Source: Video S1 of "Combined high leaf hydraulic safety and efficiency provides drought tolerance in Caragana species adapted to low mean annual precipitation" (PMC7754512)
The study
The authors grew 10 Caragana species, originating from sites with different mean annual rainfall, in a common garden glasshouse. They measured how leaf water transport, gas exchange, the hormone abscisic acid and vein embolism (gas blocking the water-conducting xylem) change as plants or leaves dry out.

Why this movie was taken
It is the animated version of a figure panel for C. korshinskii, a species from a low-rainfall habitat (name printed in the frame). A leaflet was imaged by the optical method, with a digital camera on a microscope, while it dehydrated; embolism is detected as changes in pixel coloration. No dye or genetic marker is used. Left: the leaflet. Right, on black: the map of detected embolism, in yellow to red; the colour code is not explained in the available text, but probably encodes when or at what water potential each pixel changed. The analysis covers first-order (midrib) and second-order veins; finer veins were mostly not visible. No clock or scale bar is printed; frame interval not stated.

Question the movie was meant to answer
Where in the vein network does embolism appear as the leaflet dries, and in what order?

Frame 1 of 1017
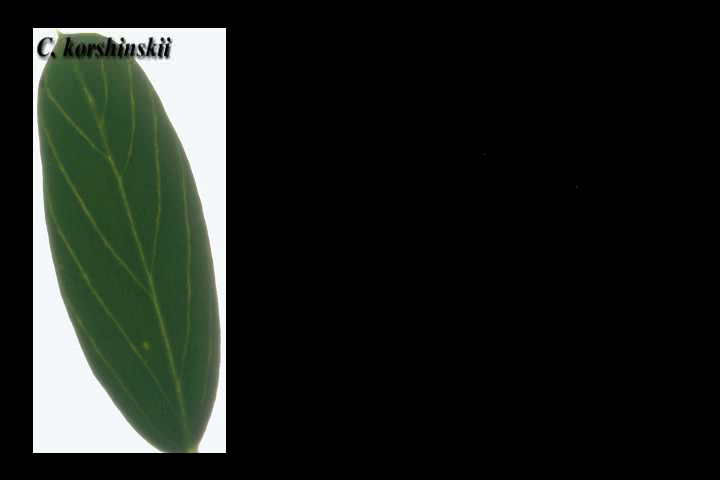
The leaflet of C. korshinskii is a water-delivery network feeding photosynthetic tissue. Its midrib enters at the base and runs to the tip, giving off second-order veins at narrow angles that sweep toward the margins. Inside these veins, dead, hollow xylem vessels carry water under tension. Evaporation from mesophyll cell walls, normally lost through stomata, pulls on continuous water columns, and cohesion between water molecules passes that pull back toward the stem.

As the leaflet dries, stomata generally close, but water still leaks through the cuticle and incompletely closed pores, so tension keeps rising. Eventually gas can be drawn into a vessel, probably through pit membranes, and expand to fill it. That embolism cuts a supply route, and the movie asks which veins lose theirs first.

At this point the major veins show no detected embolism: the map is blank apart from two isolated faint specks that trace no vein and are probably noise. In the leaflet picture the blade is broad and unwrinkled, and the veins stand out because they transmit more light than the chlorophyll-rich mesophyll. The picture does not say at what stage of drying it was taken, so turgor can't be judged from it. Because the method detects changes, any vessel already gas-filled before imaging would go unseen, so full conductivity is likely but not proven.

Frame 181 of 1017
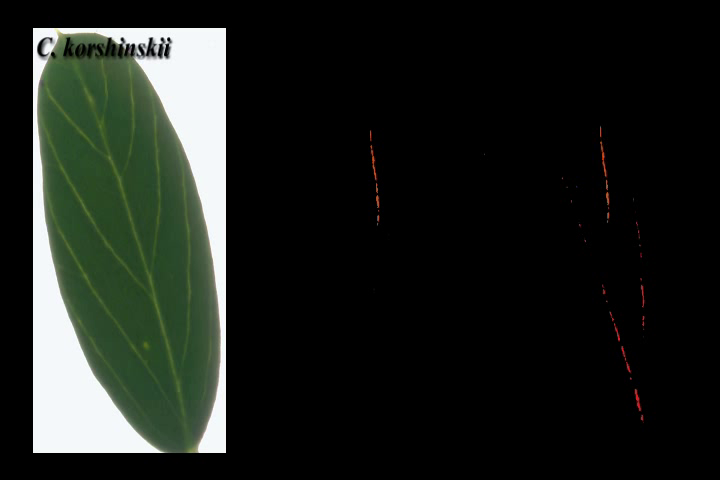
Embolism has begun in the major veins and is spreading in bursts. By frame 81 one event has marked the midrib's basal part together with the outer stretch of a basal second-order vein on one side, so the two failed within the same imaging step. By frame 85 a second event adds sparse traces farther along the midrib toward the tip. Nothing more appears until frame 179, when the next second-order vein toward the tip, on the same side, embolises over a long stretch without any obvious midrib gain. It appears in both halves of the map, which show the current event beside the running total.

This stepwise pattern fits gas filling whole vessels or connected groups once tension exceeds what their pit membranes can hold. In other species too, embolism tends to start in the midrib and thicker veins (PMC7076359, PMC12282127). Vessels shared by midrib and basal branch could explain their joint failure, though similar thresholds could as well. The midrib probably still conducts through neighbouring vessels, since not all need embolise together. Gaps in the lines may be undetected embolism rather than water-filled xylem. The leaflet picture beside the map is a still, so the state of the living tissue can't be followed.

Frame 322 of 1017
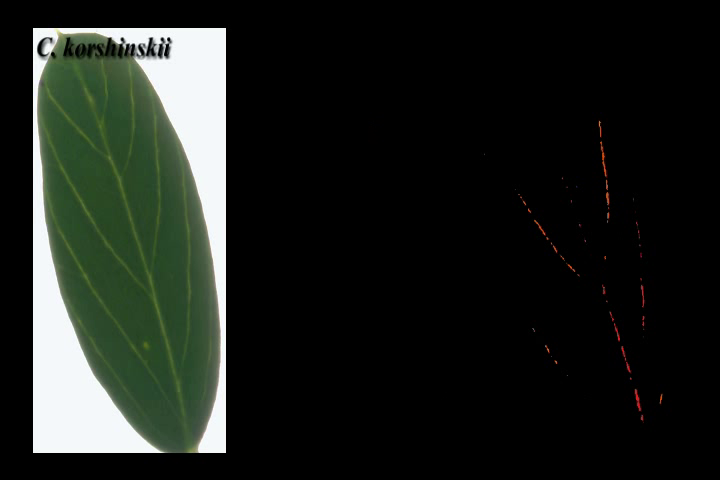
Embolism has now crossed to the other half of the blade. At frames 185 to 187, two consecutive events fill part of a second-order vein opposite the one lost at frame 179, the inner stretch first and then an outer piece. It branches from nearly the same level of the midrib and gains nothing more in this interval. Gas therefore filled these vessels in short bursts, rather than creeping outward as a slow front. Gas may have spread through shared midrib vessels, or two similarly vulnerable veins may have failed separately at rising tension; the movie doesn't show which.

A short segment near the base, beside the opposite margin, also appears at frame 185. By frame 229, the basal second-order vein on the newly affected side carries broken traces, and a speck lies between the vein lost at frame 179 and the midrib. By frame 305 that vein has gained a little at its outer end. The vein between the two newly affected ones shows no detected embolism, so failure does not run in simple sequence from base to tip.

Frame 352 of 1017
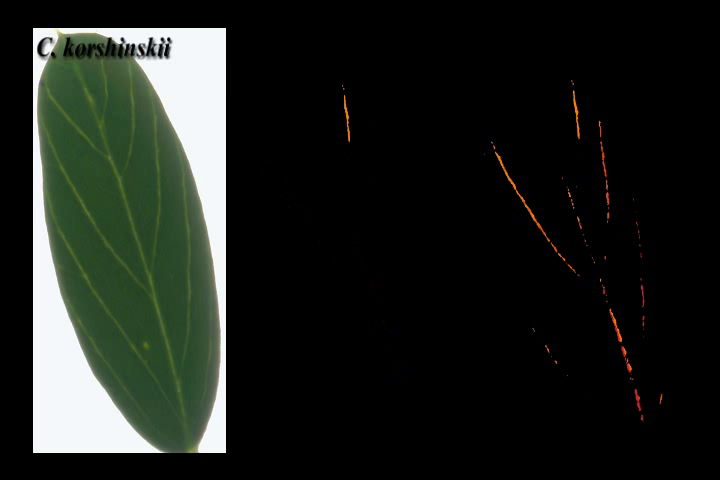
The network is losing more vessels in veins that had already embolised, as well as in a new one. By frame 323 a single event fills out the vein that failed at frames 185 to 187, carries it nearly to the margin, and at the same time thickens the traces in the midrib's basal half. By frame 327, in the next step, the midrib's middle stretch gains broken traces. This supports the idea that each vein holds parallel vessels with different failure thresholds, so midrib and branch were only partly embolised earlier. Joint failure of the branch and the midrib below it suggests that gas filled connected vessels, though similar thresholds could also explain it.

No further embolism is evident at frame 332. Between frames 347 and 351, the next second-order vein toward the tip, on the side that failed first, embolises along its outer part, with its inner piece marked a step before the longer outer one and no obvious midrib gain. Failure on that side has therefore progressed from base toward tip, while the skipped vein opposite still shows none.

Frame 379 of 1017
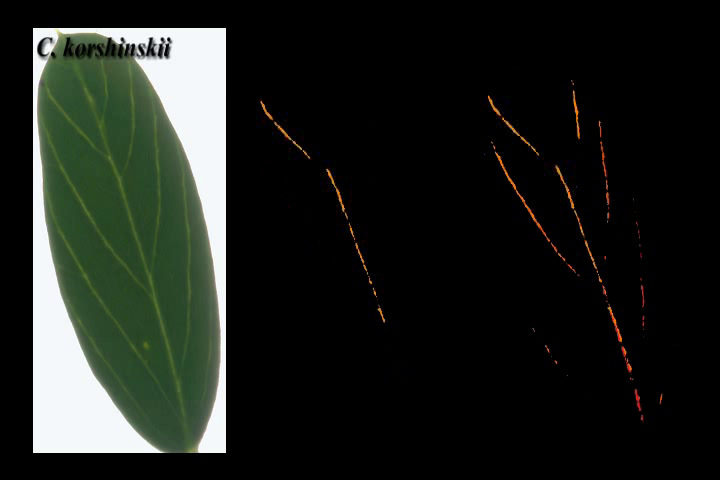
A connected set of vessels appears to have embolised as one unit. No gain is evident at frame 357, but at frame 379 a single event has marked the next second-order vein toward the tip, on the side that failed second, together with a long midrib stretch. That stretch starts almost at the vein's junction and runs toward the base, filling in and extending the broken traces there, while the midrib beyond the junction gains nothing obvious.

This strengthens the case for gas passing between midrib and branch: the embolism follows the route that would supply this vein, probably through vessels that run within the midrib and turn out into it. Two independent failures remain possible, and the gas's direction is unresolved, because the whole route appears within one imaging step.

The midrib now carries embolism along most of its length below that junction, though parallel vessels probably still supply the tip. The skipped vein remains unmarked.

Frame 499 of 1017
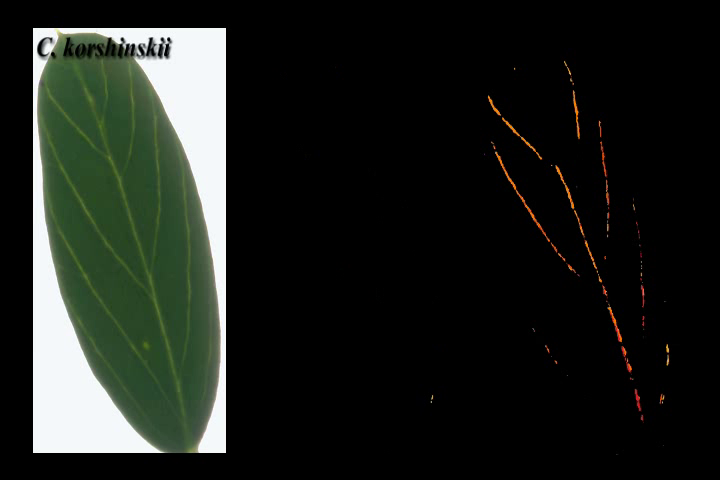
Embolism has slowed to small gains, mostly in veins already affected. No new second-order vein fails between frames 379 and 499, which suggests that the remaining water-filled vessels withstand higher tension, although slower drying could also produce this lull.

By frame 383, in the step right after the main event, traces partly bridge the gap between the branch and midrib stretch marked at frame 379, modestly supporting a connected route. On the side that failed first, the basal second-order vein gains sparse traces by frame 415, and the next vein extends toward the midrib by frame 433. The vein beyond it lengthens at its outer end in two steps, by frames 461 and 489. These additions probably represent residual vessels or vessel ends emptying after the main bursts.

By frame 497, a new segment appears along the basal margin on that side, and by frame 499 the short one nearer the base thickens. They lie close to a faint vein just inside the margin, so they may be embolism there, though shrinkage of the drying edge could mimic it. The skipped vein stays unmarked.

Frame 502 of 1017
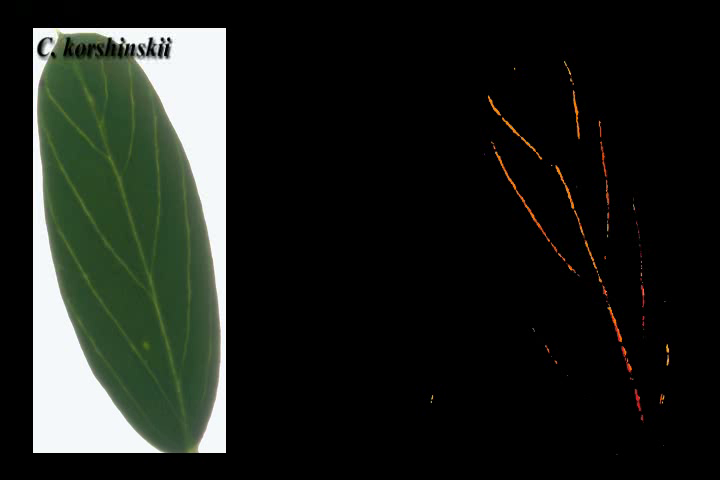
The vein network shows no further loss of vessels between frames 499 and 502: the traces in the midrib and second-order veins neither lengthen nor fill in, and the current-event half of the map still holds the small marginal segment that appeared by frame 499. Each new event stays on display for about four frames, so these frames probably belong to a single imaging step. They therefore say little about whether the remaining vessels are withstanding the present tension, or whether tension is still rising.

The skipped second-order vein remains unmarked, and the midrib beyond the junction reached at frame 379 has still gained nothing obvious, so water may still reach the tip through vessels that have not failed.

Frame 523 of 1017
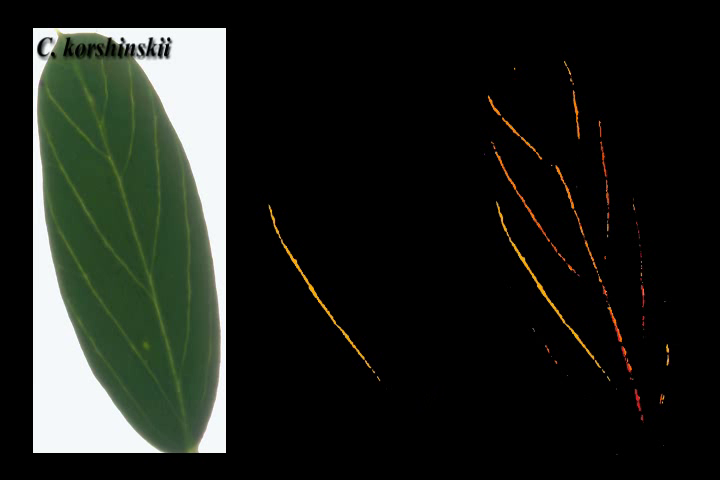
The skipped second-order vein has now embolised, ending the lull. Nothing has failed in it at frame 505, yet by frame 521 one event marks an almost unbroken line from near the margin toward the midrib. It is the largest single event so far, adding about a fifth of all the embolism mapped in the movie. Such a complete gain suggests that its conduits are well connected or share nearly the same threshold. It also suggests that tension kept rising during the lull, although delayed gas entry at steady tension is possible.

This vein resisted longer than neighbours on both its basal and tip sides, so vulnerability here reflects each vein's own vessels and connections more than distance from the base. Unlike the event at frame 379, this one adds no obvious midrib stretch, and the trace breaks up short of the junction. Gas could have entered from already embolised midrib vessels, but the movie doesn't show its source. Nearby mesophyll has probably lost much of its direct supply, though its condition isn't recorded here.

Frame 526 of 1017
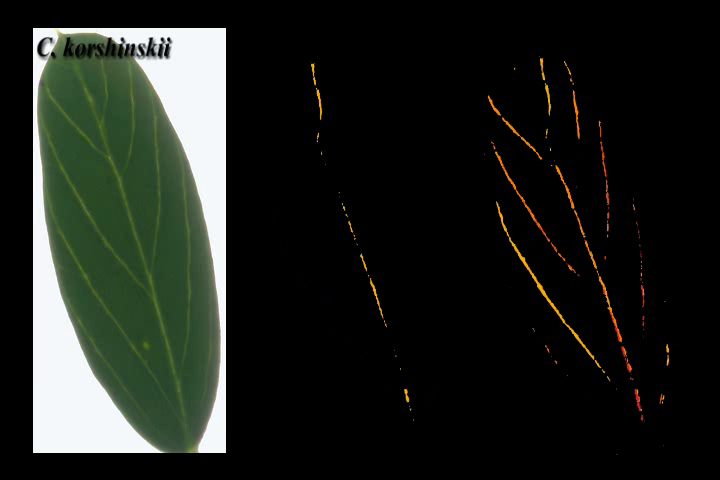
The network has lost another long supply route, this time one that probably helped feed the tip. By frame 524, in the imaging step right after the skipped vein failed, one event marks the next second-order vein toward the tip on the side that failed first, together with broken midrib stretches reaching nearly to the base. Nothing more is evident by frame 526. The new trace bends from this vein into the midrib beyond the junction reached at frame 379, where sparse marks now appear.

Much of this event lies along midrib that had already embolised, which supports the view that parallel vessels there survived the earlier bursts. Vessels running through the midrib into this branch probably emptied as a connected group. Failure close behind the previously skipped vein may reflect spreading gas, lost supply raising local tension, or similar thresholds; direction is unresolved. The extreme midrib tip remains unmarked, so any remaining water-filled vessels may still supply it.

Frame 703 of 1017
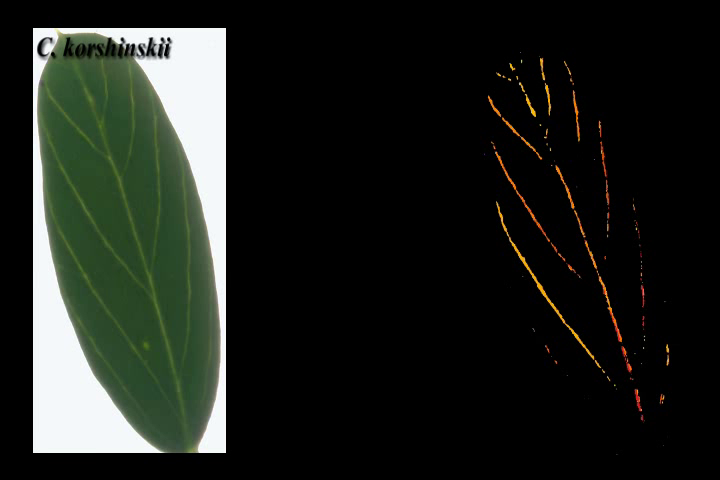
Embolism has now reached the apical midrib, one of the last unmarked major-vein stretches. By frame 553 scattered traces appear there and in a short side vein near the tip, and by frame 583 the midrib traces have joined into a denser, still broken line. The apical vessels held water after most of the midrib below had lost at least some vessels, perhaps because they are narrower and more resistant, as thinner veins tend to fail later in other species (PMC12282127). Loss of supply from below may also have raised tension there, and gas could have entered from the branch lost by frame 524; the source isn't visible.

After that, gains are small. A few traces extend the basal vein on the first side by frame 589. A sparse set of marks at frame 641 follows the vein that first failed at frame 185, probably a remaining vessel, and the formerly skipped vein gains a little toward the midrib. Between frames 675 and 683 a few more marks touch the two more apical of the first side's already failed veins and the extreme tip. The network is therefore close to running out of detectable vulnerable vessels, or is drying more slowly.

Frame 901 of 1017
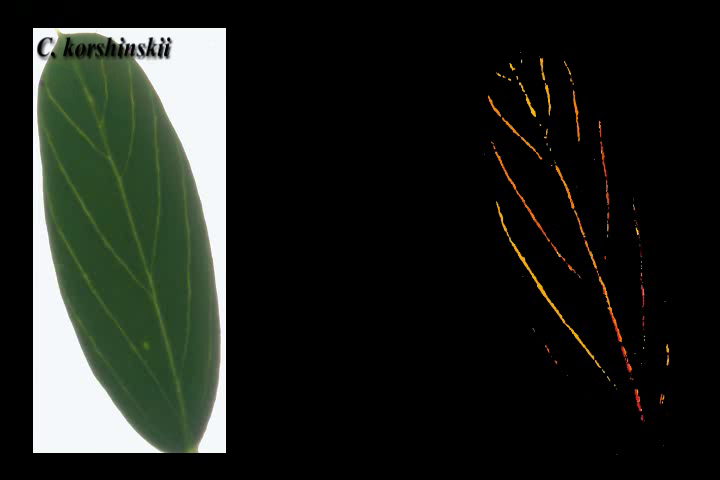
The vein network has almost stopped losing new stretches, but vessels inside already affected veins still empty. By frame 709 the vein that first failed at frame 185 gains a few marks along its outer part, and by frame 719 a few more toward the midrib, together with a short new trace near the outer end of the basal second-order vein on the side that failed first. By frame 723 the largest event of this interval marks the midrib again, just basal to the junction reached at frame 379. A few specks follow lower in the midrib by frame 749, and nothing more is evident up to frame 901.

The midrib event lies almost wholly along xylem already marked at frame 379, so it hardly changes the running total. It suggests that single veins hold vessels with widely different thresholds, and that some midrib vessels outlasted nearly every branch, although a vessel finishing emptying is also possible.

The long quiet stretch fits exhaustion of the detectable vulnerable vessels, with the most resistant ones still water-filled, but slower drying would look similar. The basal vein on the other side still carries only broken traces: it may retain working vessels, or its embolism may be poorly detected because the vein is faint.

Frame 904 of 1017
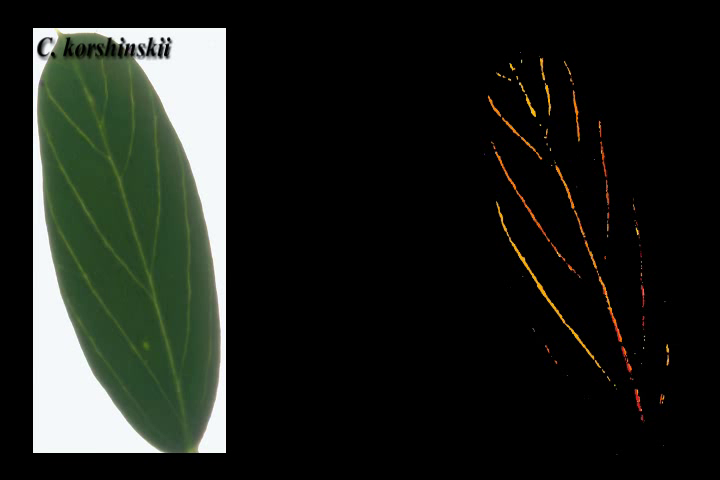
The vein network remains on its plateau: between frames 901 and 904 no vessel visibly embolises, and the existing traces neither lengthen nor fill in. These frames span about one imaging step, so they can't distinguish a supply of detectable vulnerable vessels that is nearly used up from an ordinary pause between bursts.

The accumulated map keeps a record of the failure order. Its colour scale advances steadily with the frame at which each stretch failed, from the basal midrib and the first-failed basal vein to the formerly skipped vein and the apical midrib, so it encodes time or the water potential that falls with it. Read this way, the map restates the sequence already seen: vulnerability varies among veins, and among vessels within a vein, because the late-failing skipped vein lies between earlier-failing neighbours.

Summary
The leaflet's major veins carry water under tension in dead xylem vessels. As the leaflet dries, tension presumably rises until gas enters vessels and blocks them. No vein was marked at frame 1. At frame 81 the midrib's basal part and a basal second-order vein embolised in one event. By frame 187 failure included second-order veins on both sides of the blade. A burst at frame 323 deepened damage in a branch and the basal midrib together, another branch failed by frame 351, and at frame 379 a further branch and a long midrib stretch failed together. Roughly 57% of the finally mapped embolism was then in place.

After a lull, a long-resistant vein failed by frame 521, another branch with midrib stretches by frame 524, and the apical midrib between frames 553 and 583, bringing the total to about 97%. Only small gains followed, including a late midrib event at frame 723 and a short mark beside the formerly skipped vein at frame 919. Failure was therefore stepwise, and parallel vessels probably kept embolised veins partly conducting between bursts. The leaflet picture is one still repeated throughout, so wilting, shrinkage and turgor can't be followed. Times are frame numbers only, because no clock is given.

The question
The movie answers partly: location is clear, order mostly so. Embolism began in the basal midrib and a basal second-order vein, together at frame 81, then appeared in veins on both sides. The first-affected side failed from base toward tip (frames 81, 179, 347 to 351, 524). The other did not: its middle vein failed at frames 185 to 187, its basal vein gained only broken traces from frame 229, a more apical vein failed at frame 379, and the skipped vein nearer the base only at frame 521. The apical midrib was among the last, at frames 553 to 583. This midrib-first start agrees with other species (PMC7076359, PMC12282127). Finer veins, water potentials, gas entry points and gas-filled vessels present before imaging can't be judged.

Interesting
First, one second-order vein resisted until frame 521 although neighbours on both sides had marked embolism. It then failed in a single event, about a fifth of the mapped total. Its vessels may be narrower, have less permeable pit membranes or be isolated from gas-filled midrib vessels. The delay is clear, the cause a guess. Repeated leaflets, vessel sections and pit electron microscopy could test it.

Second, branch and midrib stretches failed in the same event four times (frames 81, 323, 379 and 524), whereas the branch failures at frames 179, 351 and 521 added no obvious midrib. This suggests that some vessels run continuously from midrib into particular branches, making the leaflet hydraulically sectored. I am moderately confident, since separate failures could coincide within one imaging step. Dye or silicone injection and microCT could trace the conduits, and faster imaging the direction of spread.

Third, the midrib and several branches gained embolism more than once, as late as frame 723 for the midrib, suggesting parallel vessels with different thresholds that delay complete loss of supply. Repeated gains are clear, but continued flow is inferred, and gradual emptying is possible. MicroCT or dye uptake between bursts, paired with water potential and conductance, would show what still conducts.

